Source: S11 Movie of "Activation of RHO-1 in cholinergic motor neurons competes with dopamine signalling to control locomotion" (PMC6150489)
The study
The authors study how the small GTPase RHO-1, acting in neurons, and dopamine signalling influence locomotion in adult C. elegans. They combine mutants and transgenes and measure body curvature with a single-worm tracker, and dispersal on plates.

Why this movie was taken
It shows representative locomotion of one strain. The worm expresses constitutively active RHO-1 (G14V) from the unc-17 promoter in cholinergic neurons (called nRHO-1*), carries the dat-1(ok157) deletion in the dopamine re-uptake transporter gene, and has a transgene injected at 20 ng, the highest of three amounts (1, 10, 20 ng), line 1. The transgene expresses dat-1 from the cat-2 promoter, active in dopaminergic neurons; the caption prints "dat-2", apparently a typing error. Plain light imaging, single panel, no fluorescent marker shown. For tracking, one-day-old adults were put singly on plates with a lawn of OP50 bacteria, left 30 min and tracked for 5 min; it is not stated that this clip comes from those recordings. No clock or scale bar; frame interval not given; about half the frames are repeats.

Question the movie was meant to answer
How does a worm of this genotype move, and what shape do its body bends take?

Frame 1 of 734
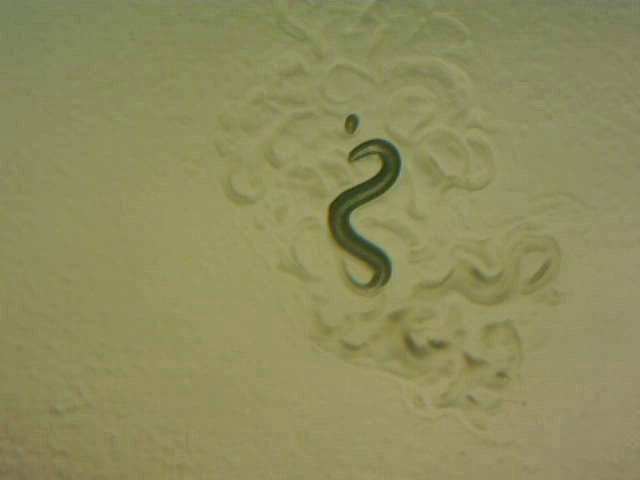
This adult C. elegans crawls by passing alternating dorsal and ventral bends along its body. Cholinergic motor neurons contract body-wall muscle on one side while GABAergic neurons relax the opposite side, and stretch feedback helps carry each bend along. Here the cholinergic neurons express constitutively active RHO-1; in earlier work, this made worms loopy and was thought to increase acetylcholine release (PMC3046162). Dopamine from a few mechanosensory neurons tunes this circuit, slowing worms on food, and DAT-1 normally ends that signal by taking dopamine back up. The dat-1 deletion should let dopamine spread and overactivate DOP-3 receptors on cholinergic motor neurons (PMC4065251), while the transgene returns the transporter to dopaminergic neurons. The clip therefore probes which gait results when uptake is restored alongside overactive RHO-1.

The worm now holds deep, alternating bends: one end, probably the head, is hooked back, the midbody curves the other way, and the other end, probably the tail, recurves into a groove it has pressed in the lawn. The groove's dark rim makes that end look longer and thinner than it is. Such strong curvature fits high cholinergic drive, although a single posture cannot show speed or direction. Curved, looping grooves crowd the surface around it, suggesting repeated deep-bend crawling within a small area, probably by this animal. The small oval near the presumed head is probably a laid egg.

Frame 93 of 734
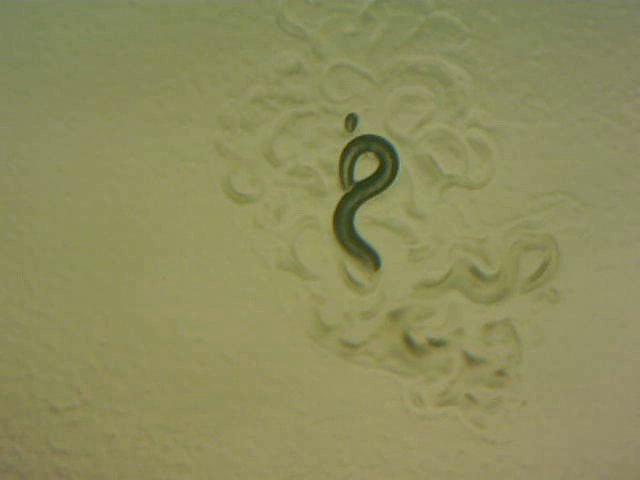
The worm advances along its own curved path, hooked end leading, and rolls that end's bend into a nearly closed loop until the tip meets the midbody. Meanwhile the opposite end slides out of its groove and leaves it empty, so body-wall muscle is propelling the whole animal rather than just curling one end. Most of this happens early; the trunk then nearly stalls with the loop held, and at the very end the tip begins to draw back along the midbody.

The leading tip keeps moving while the trunk is still. It first curls inward, then swings outward across the midbody, curls in again and straightens once more. This local bending fits head swinging and supports the hooked end being the head, so the advance is probably forward crawling. Head and neck muscles can therefore relax and recontract while the bend behind them persists.

A bend this deep probably reflects strong, sustained contraction on its inner side, consistent with excess acetylcholine release from neurons carrying active RHO-1. The stall may follow from the tip meeting the body, or from a pause in the motor command; one worm cannot show how far restored DAT-1 shapes either.

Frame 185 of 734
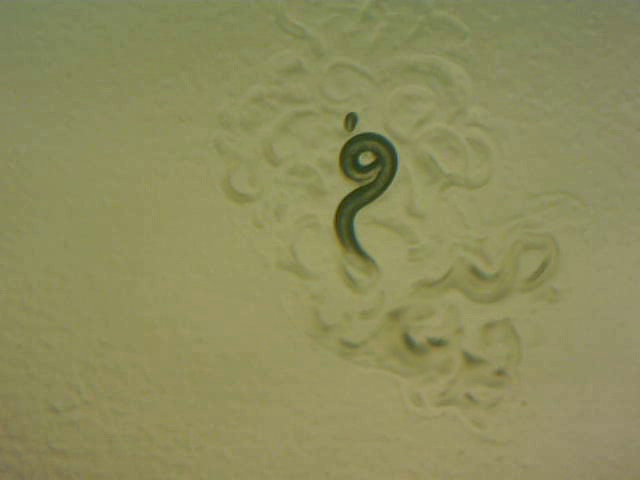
The worm backs up briefly, then drives forward again and coils more tightly than before. First the looped end withdraws from the midbody and the opposite end slides back into its groove, so the whole body moves in reverse. The worm then nearly pauses before the looped end advances. When it meets the midbody again, it turns inward and spirals inside its own bend, while the trailing end leaves the groove.

The switch probably reflects a change from B-type cholinergic motor neurons, which drive forward crawling, to A-type neurons, which drive reversal, and back. Both types use unc-17, so both should carry active RHO-1. Contact with its own body may have triggered the withdrawal through touch neurons, but a spontaneous reversal is equally possible. The inward spiral suggests strong one-sided contraction near the leading end, probably the head, so restoring DAT-1 has not prevented deep bending here. How much it contributes would need control strains.

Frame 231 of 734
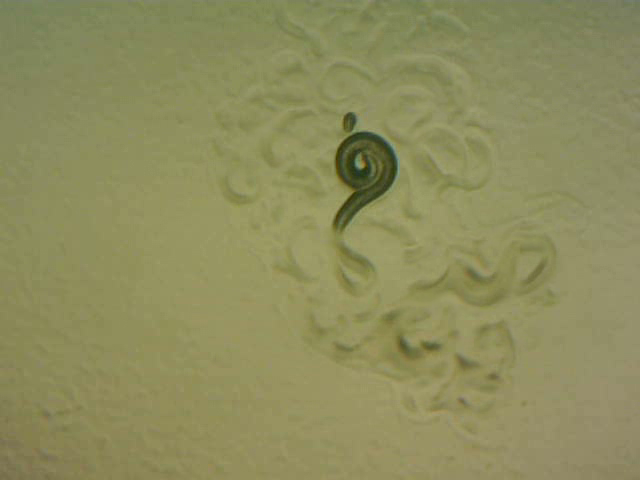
The worm keeps driving forward into its own coil, so the spiral now takes in most of its length. The trailing end slides out of its groove along the path the body has already taken, mostly in the first half of the interval, then slows. Meanwhile the leading end winds further round inside the coil. The coil stays in place beside the egg, so this crawling produces almost no net travel.

Forward drive is therefore working, but alternation is not: the leading end starts no opposite bend, and each body segment entering the coil takes on the same-side curve, probably helped by stretch feedback from the segment ahead. Excess acetylcholine release could hold that side contracted beyond what GABAergic inhibition can end. The coil may also guide itself, since a tip enclosed by its own body has little room to turn outward. The tapering of the exposed trailing end fits a tail, supporting forward crawling over reversal.

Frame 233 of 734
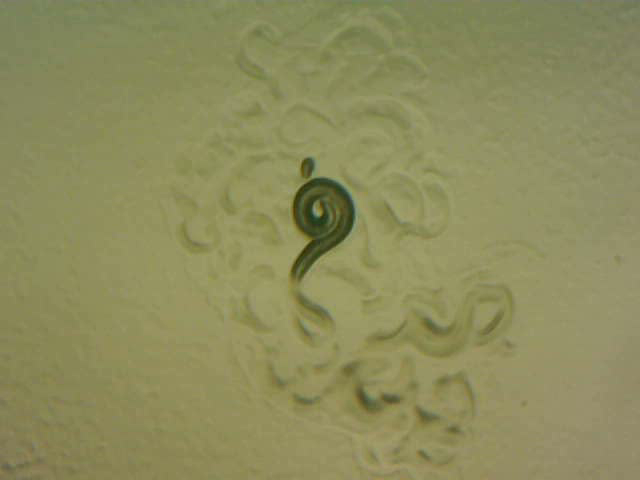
The worm does not crawl or change posture over these two frames. It holds the same coil, with the leading end wound inside and the tapering tail still exposed. The egg and the old grooves shift together with the worm, so the plate or camera was moved and this displacement is not locomotion.

The unchanged coil fits the slowing seen late in the previous interval, with body-wall muscle probably still contracted along the inner side, but two frames are too brief to separate a real pause from slow crawling. If the plate itself was moved, the vibration could matter. In other work, a tap to the plate activates touch neurons and often triggers a reversal through the A-type motor neurons. No such response is visible yet, and any backing out that follows soon could be evoked rather than spontaneous.

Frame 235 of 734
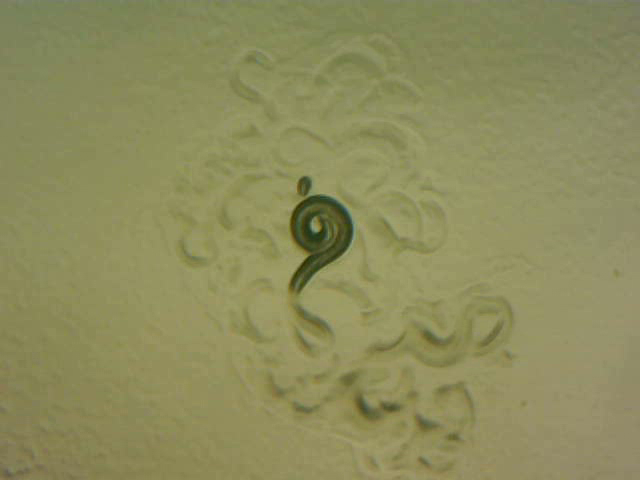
The worm still does not crawl: it keeps the same coil, with the leading end wound inside and the tapering tail just touching the empty groove behind it. The egg and old tracks are displaced along with it, more at the far end of the arena than nearer the tail side. The slight shortening of the worm is therefore probably a distortion from plate or camera motion during image capture, not body-wall muscle contraction.

The tail has not slid back into its groove, so no reversal has begun. If the plate was jolted, the touch circuit has not yet produced visible backing, but this interval is too short to call the worm unresponsive. The held curve is compatible with continued muscle tone on the inner side, possibly sustained by cholinergic drive, though an unchanged posture adds no new evidence about RHO-1 or restored DAT-1.

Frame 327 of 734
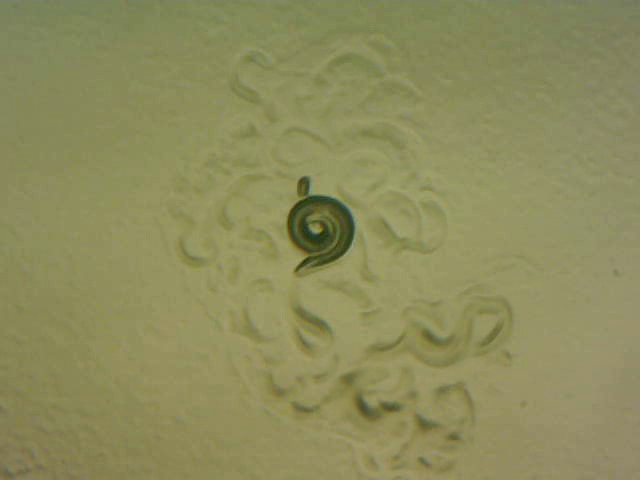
The worm resumes slow forward crawling and feeds nearly its whole body into the coil. The tail draws away from the groove it was just touching and swings round toward the coil, creeping at first and then moving more steadily. Forward drive, probably through B-type cholinergic motor neurons, has thus outlasted the near-pause. No backing follows the earlier plate or camera movement, which weakens the idea of an evoked reversal.

The coil widens slightly and now meets the egg, and its central gap opens a little. Incoming body is therefore laid around the existing turns rather than tightening them. The outer turn is gentler than the inner one, so its curvature is probably set partly by body contact and not only by contraction on the inner side. In the last part of the interval the inner end, probably the head, stops following the spiral and reaches straight across the top of the gap to its far side. Head and neck curvature has thus begun to ease just as the same-side bend arrives close to the tail. Restored DAT-1 has not prevented this coiling, though only control strains could show its contribution.

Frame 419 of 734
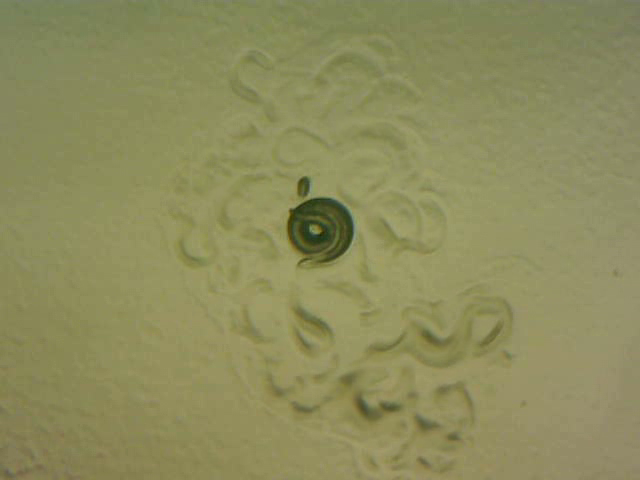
The worm works its head across its own coiled body while the trunk nearly stops. The tail makes most of its inward swing early and then hardly moves, and the coil keeps its size and place. Forward drive has thus weakened, or the packed turns now resist further sliding.

The head no longer ends in the central gap. Early in the interval it lies across the neighbouring turns, seen as a band that crosses them, and it then tilts toward and away from the egg side several times. At the end a small tip pokes past the coil's outer edge just below the egg. The tip continues the band, so it is probably the head pushing over or under its own body; a bulge at the vulva is a less likely alternative.

Head and neck muscles can therefore straighten and switch sides inside the coil, so the head is not trapped there. GABAergic relaxation of the inner side may contribute. The body behind the neck keeps its same-side curve, so this is not recovery of alternating bends.

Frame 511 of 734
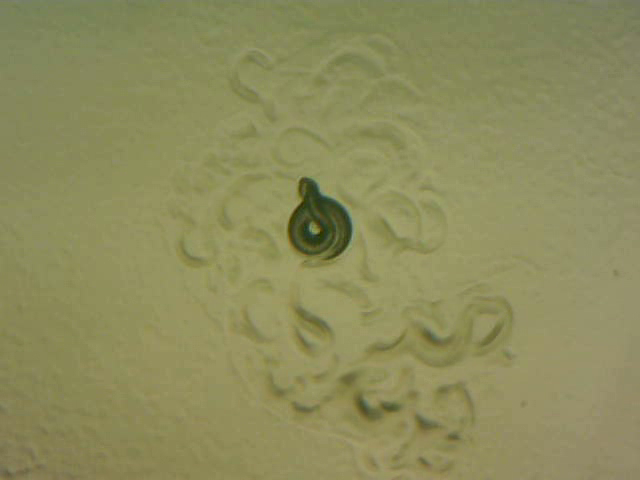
The worm probes outward with its head and then breaks out of its coil. The tip seen earlier pulls back almost at once. After a delay it bulges out again and extends as a slim point on the far side of the egg, sweeps back toward the coil and tucks in. It then swings out on the egg side, widens to a neck-sized projection that lies against the egg, and mostly stalls there. The projection continues the band crossing the turns, so it is almost certainly the head, and the vulval-bulge alternative now looks unlikely.

These out-and-back sweeps resemble foraging-like swings of head and neck muscles, which nerve-ring motor neurons can move apart from the body. The neck now runs outward rather than around the coil, so inner-side contraction must have eased there, possibly with GABAergic relaxation. Forward drive probably helps late on: the tail, still for most of the interval, slides inward once the head is out and leaves a pale groove behind its tip.

The turns behind the neck remain stacked, so the straighter posture has not spread along the body. Deep bending thus persists despite restored DAT-1, but self-contact may also hold the coil. The egg may be slowing the head's exit.

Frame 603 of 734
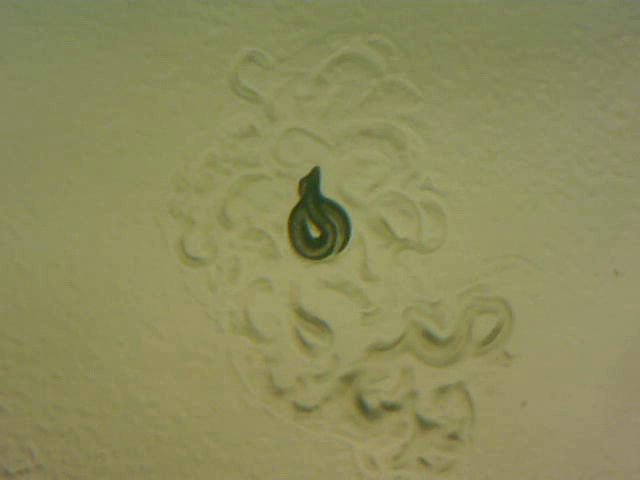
The worm now swings its head repeatedly from side to side while its body slides slowly out of the coil. The head pushes past the egg, its tip alternately pointing straight outward and bending over to the side away from the egg, so the egg no longer seems to be a serious obstacle. Meanwhile the tail leaves its groove and follows the outer turn, and the central gap stretches from round to teardrop-shaped as the body behind the neck straightens. This slow, fairly steady advance supports forward drive.

The head swings show that alternation survives at the front. Head muscles are driven partly by cholinergic neurons such as SMD and RMD, which should also express active RHO-1, so overactive RHO-1 does not abolish switching there. The swings do not yet spread backward: the rest of the body keeps its same-side bend, probably through sustained inner-side contraction, stretch feedback and self-contact. This genotype still bends deeply, but how far restored DAT-1 shapes the movement remains open.

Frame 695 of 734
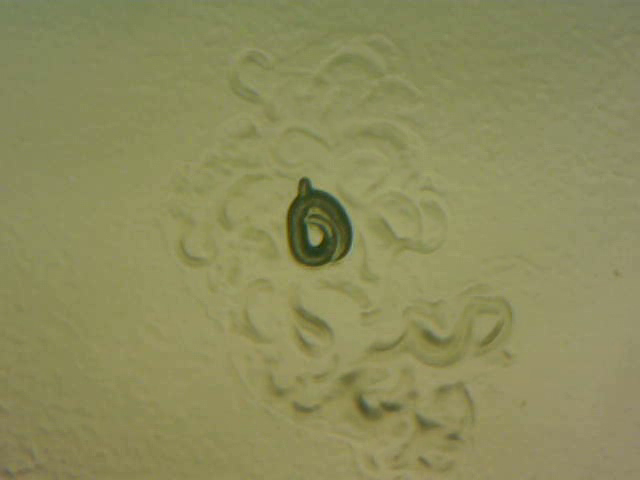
The worm undoes its escape: the head swings over to the egg's other side as it draws back, slips behind the egg and rejoins the coil, leaving only the egg projecting from its edge. The withdrawal is fairly quick and is complete by mid-interval. The central gap widens and rounds up as the neck's straight stretch disappears, so the straightening was transient and the forward exit I described was not sustained.

The tail slides back only slightly along the outer turn while the coil lengthens a little. The neck therefore probably bent back into the coil, perhaps with a short reversal, rather than the whole body backing up far. Renewed one-sided contraction from cholinergic drive could do this, but so could a head-withdrawal response to touch.

Late on, the head lies inside the central gap. Its tip first rests against the neighbouring turn, then pulls away so that light opens beside it, and at the end arches back across the gap. Head and neck muscles thus keep bending and unbending while the outer turns stay nearly still. Deep same-side bending still wins over alternation in the body; whether restored DAT-1 alters that balance cannot be judged from this animal.

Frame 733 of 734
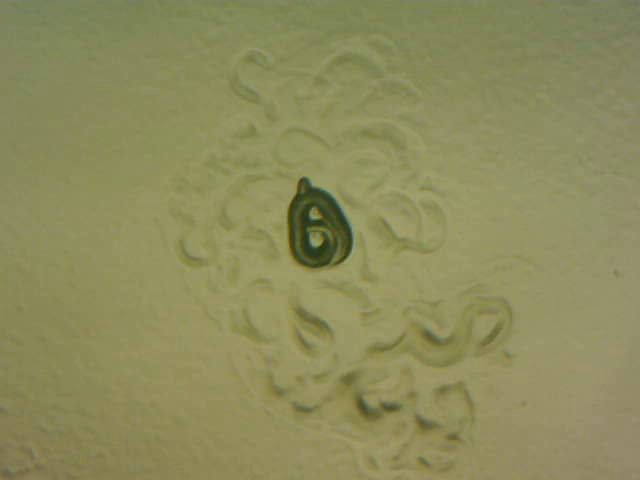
The worm keeps its body coiled while its head, still inside the central gap, swings from side to side. The inner segment first reaches across the gap, then folds back along the surrounding turn by mid-interval, leaving a single teardrop-shaped opening. It then curves out again and finally bridges the gap, splitting it in two. The outer turns and the tail hardly move, so this is local bending rather than crawling.

The head's place inside the gap supports the neck having bent back into the coil during the withdrawal.

Head and neck motor circuits can therefore still switch sides while the body holds its same-side bend, probably through cholinergic drive plus self-contact. Without a head bend spreading backward, the worm ends the clip beside the same egg. Deep coiling persists in this dat-1-transgene animal, but whether the transgene changes its severity needs control strains.

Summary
Crawling requires cholinergic motor neurons to contract body-wall muscle on one side while GABAergic neurons relax the other, with the bend then switching sides and spreading along the body. Active RHO-1 in the cholinergic neurons probably biases this system toward contraction. Dopamine tunes it, and DAT-1 limits dopamine's duration and spread; in other work, losing dat-1 overactivates DOP-3 on cholinergic motor neurons (PMC4065251).

The worm starts with deep alternating bends (frame 1). It advances until its leading end, probably the head, meets its midbody, swings that tip while the trunk stalls (by 93), backs up briefly, then drives forward into a spiral (by 185–231). The plate or camera moves around frames 231–235 without evoking visible backing, and by 327 nearly the whole body has entered the coil. The head then works across its own turns (by 419), pokes out twice before emerging against the egg (by 511), and swings repeatedly as the body slides slowly (by 603). It draws back by 695 and keeps bending within the central gap until 733. Forward drive and head switching persist, but regular body alternation does not resume. The worm ends beside the same egg.

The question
This worm moves by slow, intermittent crawling with very deep bends. These begin as a strongly curved S (frame 1) and become a same-side coil holding most of the body (231, 327), with little net travel. The head's exit does not release the coil (511), and the body is still coiled at the end (733).

Other movies of the study give this posture a meaning. The nRHO-1*; dat-1 worm without the transgene crawls with open, shallower bends and typically spans about 0.7 of its body length. The worm here spans about 0.4, like or below the nRHO-1* worm and the worms carrying genomic dat-1 or 10 ng of this transgene (each roughly 0.45–0.5), all of which loop and coil. The wild-type worm crawls as a shallow sinusoid. The pattern fits losing dat-1 suppressing the deep bends of nRHO-1*, and dat-1 in dopaminergic neurons restoring them. Each clip shows one worm, so this is suggestive, and speed and bend frequency cannot be measured without a time scale.

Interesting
1. The head keeps switching sides while the body stays bent (by 93, 419, 603, 733), so head and body circuits may differ in sensitivity to active RHO-1. I am fairly sure of the movement and unsure of the cause. Calcium imaging of head and body muscles, or RHO-1* restricted to ventral cord neurons, could test this.

2. The coil may sustain itself: entering segments follow the existing turns, and the worm reversed after first touching itself (by 185). Coils do open again in the clips of the genomic-dat-1 and 10 ng worms, so self-contact does not lock them for good. Stretch feedback, contact and cholinergic drive are all plausible, and my confidence is low. Touch-defective mec-4 mutants, gently uncoiling worms, or confining them in channels could separate these.

3. Curved, looping grooves are crowded around the worm (frame 1), suggesting that repeated deep bending kept it local. Coiling might also favour one side. I am moderately confident of the local history if this worm made the tracks, but cannot tell ventral from dorsal. Long recordings of single worms on fresh plates, scored relative to the vulva, would test both.

